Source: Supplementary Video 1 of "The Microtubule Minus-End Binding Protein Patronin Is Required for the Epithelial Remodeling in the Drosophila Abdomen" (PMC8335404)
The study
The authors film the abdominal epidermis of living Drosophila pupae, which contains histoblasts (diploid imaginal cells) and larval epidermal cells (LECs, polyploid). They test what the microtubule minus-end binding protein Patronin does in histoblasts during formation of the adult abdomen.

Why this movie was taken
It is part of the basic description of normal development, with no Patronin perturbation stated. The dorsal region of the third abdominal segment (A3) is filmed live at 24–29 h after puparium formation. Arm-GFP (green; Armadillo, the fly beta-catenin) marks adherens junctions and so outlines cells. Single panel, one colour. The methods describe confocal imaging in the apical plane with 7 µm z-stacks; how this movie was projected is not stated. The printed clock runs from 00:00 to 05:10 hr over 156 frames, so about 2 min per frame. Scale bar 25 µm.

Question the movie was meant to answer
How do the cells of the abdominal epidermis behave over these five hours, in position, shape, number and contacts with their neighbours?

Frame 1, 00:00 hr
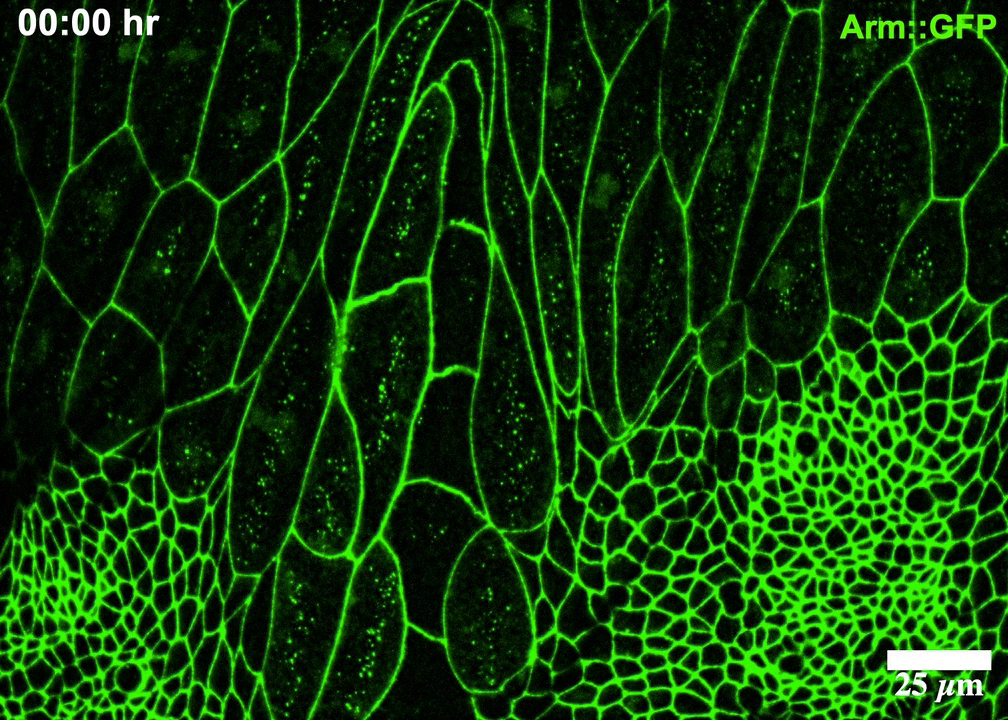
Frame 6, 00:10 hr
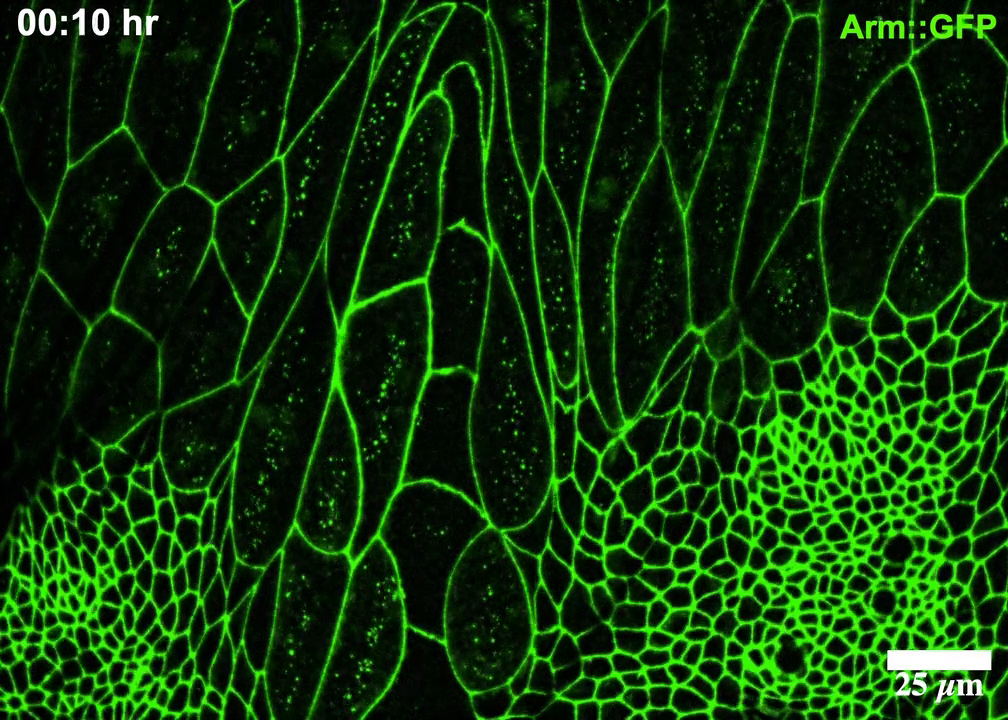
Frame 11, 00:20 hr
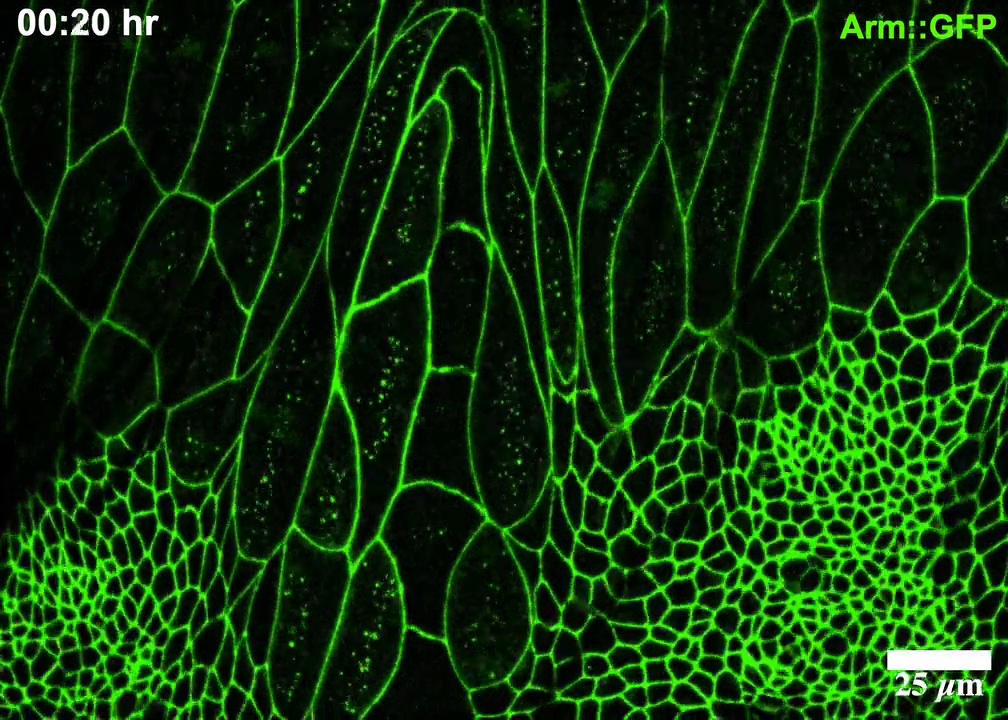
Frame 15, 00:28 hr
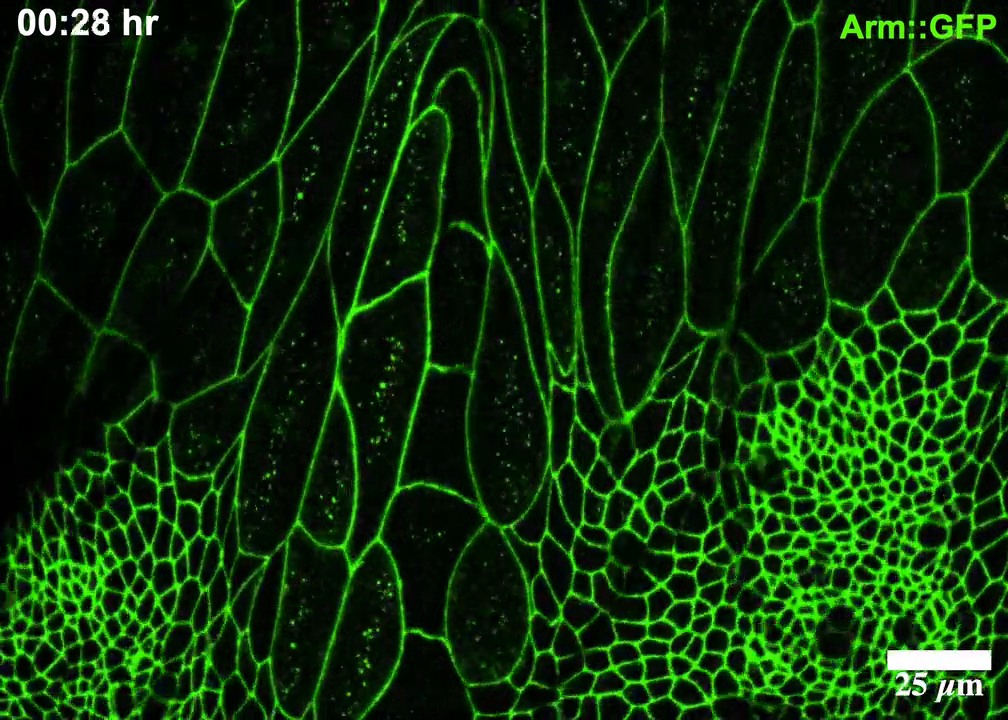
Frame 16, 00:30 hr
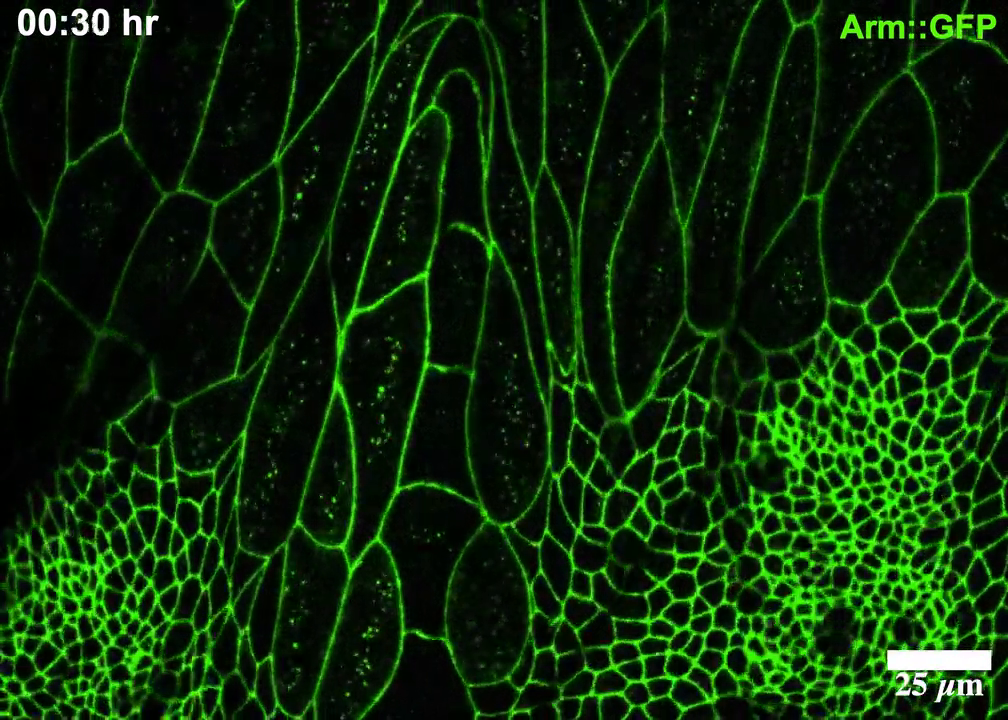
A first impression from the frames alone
A sharp step in histoblast size inside one nest. Seen: histoblasts beside the column have clearly broader apices than those in the core, and the change is abrupt, especially in the first three hours, with a tight file of bright small cells along it. The step lies roughly behind the notch where LEC tips wedge into the nest front. Established: each hemisegment has separate anterior and posterior dorsal histoblast nests that fuse. Inference: the step could be an anterior–posterior seam rather than a simple core-to-margin gradient, with the two populations differing in growth, division or tension.

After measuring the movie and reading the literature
A sharp cell-size line inside one nest
In one nest of the developing fly abdomen, cell outlines of about 40 square micrometres give way to ones of about 15 along a narrow line that lasts for hours; distance from the larval cells alone does not account for it, and its cause is untested.

First, what could not be shown. The seam reading needs a compartment marker and the AP direction; the movie has neither, and larval cell drift did not supply the direction. It also needs the line to be a lineage border. I tested that, and it came out undecided: a line carried by tissue flow sorts large from small cells no better than a line fixed in the image (99 vs 97 of 119 cells at frame 80), and 12 of 82 tracked cells lie on the other side of the refitted step at frame 80, against 3 of 91 at frame 50 and 1 of 65 at frame 130. The refit itself wanders by 6 µm.

What is seen. Adult abdominal skin grows from histoblast nests that spread and replace giant larval cells; anterior and posterior nests meet at about 18 h, before this movie. In one nest, cells beside the larval column have apices of 36-45 µm² and core cells 15-19 µm² at frames 26-80, whatever the segmentation setting. A step fits better than a continuous broken line by 11-17 BIC units in 5 of 15 sampled frames (26-60), only slightly better in the 7 later frames, and not in the first 3. The step therefore sharpens during the first 50 minutes; the first reader's 'especially the first three hours' is only partly right. Size persists: at frame 130, 20 of 21 tracked column-side cells but 15 of 44 core cells exceed 25 µm². The 'bright file' is mostly the edge of a bright core.

The ordinary explanation is that histoblasts next to larval cells are larger, as published for the anterior nest. It holds here too, but is not the whole account in frame 40: at 20-30 µm from the larval front, 18 column-side cells have a median of 44.7 µm² and 29 core-lobe cells 16.5. The front was traced by hand in one frame.

A minimum in dorsal movement, a notch and a later blurred strip lie near the line, and cell rows number about 9 and 21-22. These suit a seam between fused nests; I put that at about 50%, as inference. Against it, Video 5 shows no clear step, though nuclei there are crowded and hidden, and the neighbouring nest shows none.

The source paper's text and the eight figures viewed do not mention it. The nearest paper, PMC8967408, reports the margin gradient and outlines both nests; its heat map might already show the step. New case of a known kind, n = 1.

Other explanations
Margin effect (histoblasts near LECs have larger apices; published, PMC8967408), as the whole cause: about 25%. It is real here: right-lobe cells rise from 14 to 27-38 µm² within 15 µm of the front, left cells fall from 54-66 to 36. Against: the jump at matched distance in frame 40. A margin effect stronger on the column side, or depending on LEC pull direction, is not excluded.
A regional line inside one compartment (patterned territory or growth state): about 20%. Orientation is unknown, so the large-cell zone could be anterior. Against: narrowness; the published far-anterior Toll-1 domain is graded.
Fold, tilt or focus: about 4%. A blurred strip appears from about frame 80, but tilt cannot make a 50 µm-wide core of small cells.
Segmentation or display scaling: about 1%.

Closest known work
Nearest: PMC8967408 (Curr Biol 2022; opened in part). E-cad movies 16 to ~33 h with cell-area heat maps and outlined anterior and posterior nests. Says peripheral cells of the anterior nest have larger apices than central ones, perhaps due to LECs; shows a myosin cable at the AP nest boundary. Same: large margin cells, small core. Differs: no abrupt size step or A-versus-P area comparison in the passages read. Its Fig 1E heat map may show one; I could not view it.
PMC7729853 (opened in part): Toll-1 in P keeps the AP boundary straight in abdominal histoblasts. No area difference found.
PMC10022687 (opened in part): nests meet at about 18 h; about threefold tension on AP junctions. No size comparison found.
PMC9554717 (opened in part): 37 A and 11 P cells across a segment.
PMC3314956 (opened in part): LECs move posteriorly, then dorsally.
PMC2672598 (opened in part): anterior dorsal nest ~18 and posterior ~5 founder cells; mitoses random across the nest.
Umetsu et al. 2014 not returned by search, not read.
Left as new: the abruptness and the excess over distance from LECs, in one nest.

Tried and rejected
Lineage test by moving line: no better than an image-fixed line; withdrawn as evidence. Cell tracking across the step: undecided because the refitted step jitters by 6 µm and tracks are lost (112 started, 65 left at frame 130).
Reading AP direction from LEC drift: LECs diverge from the column.
Division by side: cell counts in advected patches barely change (left 41 to 40, right 96 to 101, frames 30-130); round-cell calls are 9/538 left vs 20/1494 right summed over frames. Detector not validated, so no claim on division.
Left nest: step and hinge fit within 3 BIC units at frames 30, 40, 60, 80 (78-91 cells); few cells, oblique geometry.
First segmentation pass failed on LECs.
Video 5 nuclear density: too occluded to confirm or refute.

